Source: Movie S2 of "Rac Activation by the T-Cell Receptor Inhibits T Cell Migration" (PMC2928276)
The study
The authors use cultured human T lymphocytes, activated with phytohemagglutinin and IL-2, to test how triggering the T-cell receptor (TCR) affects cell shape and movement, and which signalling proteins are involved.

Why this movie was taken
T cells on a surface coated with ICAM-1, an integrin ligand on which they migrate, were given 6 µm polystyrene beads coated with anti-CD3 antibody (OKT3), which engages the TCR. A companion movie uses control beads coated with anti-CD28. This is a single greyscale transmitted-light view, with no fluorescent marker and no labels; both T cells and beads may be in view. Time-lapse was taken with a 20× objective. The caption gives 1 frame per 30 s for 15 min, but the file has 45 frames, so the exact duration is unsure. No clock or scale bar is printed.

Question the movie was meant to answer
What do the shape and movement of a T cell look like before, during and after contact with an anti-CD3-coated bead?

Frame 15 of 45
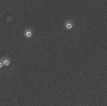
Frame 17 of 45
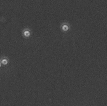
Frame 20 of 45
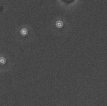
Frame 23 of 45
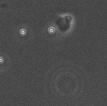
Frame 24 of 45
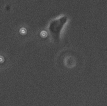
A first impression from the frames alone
The second bead was stuck to the surface before the T cell pulled it off. The notes describe the free beads as jittering and allow that the second bead drifted into reach. From about frame 13 to 42, however, this bead and the border bead keep the same spacing to within a fraction of a bead width, so their shared movement is probably stage drift. The bead that was captured first wanders by roughly a third of its width per frame over the same early period, as expected for a loose bead. After nearly 30 still frames, the second bead shifts in frame 43, jumps onto the front in frame 44 and moves inward in frame 45, while the border bead stays put. Chance diffusion is therefore a poor explanation. The front probably gripped the bead and pulled hard enough to break its adhesion, so the engaged T cell still generates traction at its front.

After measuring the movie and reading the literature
Resting bead moves only when T cell arrives
One bead that had sat still for about 14 minutes moved when a T cell already carrying a bead extended a front to it, but the movie does not show whether the cell pulled it, pushed it or simply freed it.

What the movie cannot show comes first. Pulling needs a force readout and finer timing, and a role for the T-cell receptor needs pinned control beads. Neither exists here, and the tests I could run do not favour pulling. What remains is one event, in one cell, over the last three frames.

The first reader made two claims: that the second bead was immobile before the cell reached it, and that the cell pulled it off. The first holds. I tracked that bead (A) against the border bead (C), which removes stage drift. Through frames 14-42 their spacing varied by 0.35 px per axis without trend, and cropping A as C is cropped shows that part of this is fitting error. The first bead (B), nearby, stepped 2.2-2.4 px per axis relative to A. The paper's wider Figure 1C agrees: another isolated bead drifts while A and C hold. One correction: at frame 12 the spacing was 4.25 px off, so one bead, probably C, settled only then. Beads here can change state without a cell in view.

The change point is real. A lies 2.35, 4.5 and 6.7 px from its resting place in frames 43-45, with the cell front against it. The jump is present without C as reference. Contact probably caused the release; that is inferred from timing alone.

The mechanism is open. The net motion is 3.7 px inward and 5.6 px sideways while the first bead and cell body also move toward A. Step sizes are no larger than those of free bead B. Pushing, wrapping, or release followed by passive motion fit as well as retraction. The bead's adhesion is unknown, so 'hard' is unsupported. In the anti-CD28 movie a slow bead was also displaced on cell contact, so receptor specificity is untested, though that bead was less firmly still than A.

In the passages read, the paper does not mention the second bead, and Figure 1C ends at 660 s, about frame 38. Its Figure 2 and Figure S1 show that CD3-treated cells keep protrusions and adhesion, so a front on an engaged cell is expected.

Pushing, pulling and engulfing of anti-CD3 beads was measured with a force probe (PMC3091878). Left as new is a bead-loaded crawling cell taking up a second, pinned bead: a modest single case. Pinned anti-CD3, anti-CD28 and plain beads of known adhesion would settle it.

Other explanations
1. Push, lift or wrap by the advancing front. For: sideways path, outline around A at 45, first bead and body moving 0.4, 0.6 and 1.7 px toward A. Against: 3.7 px net inward. About 40%. 
2. Contact frees the bead, then it moves passively and sticks to the cell. For: step sizes equal a free bead's. Against: A ends enclosed by the cell, so some uptake is needed. About 20%. 
3. Active traction through a bound front. For: inward steps 1.45, 1.97 and 0.72 px; T cells push, pull and engulf anti-CD3 beads. Against: dominant sideways step, sizes not above free motion, three frames, no force readout. About 25%. 
4. Spontaneous release, then diffusive capture. For: a bead changed mobility at frame 12-13 with no cell in view. Against: release coincides with contact after 29 still frames. About 12%. 
5. Stage drift or tracking artefact. Against: persists with and without C; clip errors are far smaller. Under 3%. 
Separate question, receptor: contact may move any bead. In S1, anti-CD28 bead P1 was slow beforehand (P1-P3 step rms 0.82/1.04 px against 1.7-4.2 for pairs with P2), then went from (25.6, 12.8) to (19.8, 19.8) to (5.0, 21.2) px relative to P2 in frames 8-10 on cell contact. Not excluded.

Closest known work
Nearest: PMC3091878 (opened by passages), 2011. Anti-CD3 beads on a force probe: 45 s latency, 137 s pushing, then pulling at 1.6 pN/s, often dragging the probe out and partly engulfing the bead. Same: ligand, push-pull-engulf. Differs: pipette-held cell, calibrated force, single bead. Left as new: only that a crawling cell already carrying one such bead takes up a second, pinned one (1 event), without any force measured. 
PMC5299216 (opened by passages): beads bound at the fibroblast lamellipodium edge move rearward with actin flow. Differs: cell type, poly-lysine ligand. 
PMC2928276 (source, passages and figures opened): multiple protrusions after CD3 treatment; second bead not mentioned in the passages read. 
PMC4753286, PMC6154790 (not opened, search extracts only): reviews of T cell and TCR forces.

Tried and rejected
Automatic linking of S1 beads lost tracks; detections were linked by hand and refitted for frames 1-10. The round cell at right as a second fiducial: its offset to C varies by up to about 8 px, unusable. Bead brightness as a height cue: varies with focus, no lifting claim. Step size as evidence of pulling: rejected, within free-bead range. Scale: Fig 1C bar and nominal bead size disagree (about 0.55 vs 0.8 µm/px, my estimate), so pixels are given. Literature searches for second-bead capture found no direct match; the index is open-access titles and abstracts only.

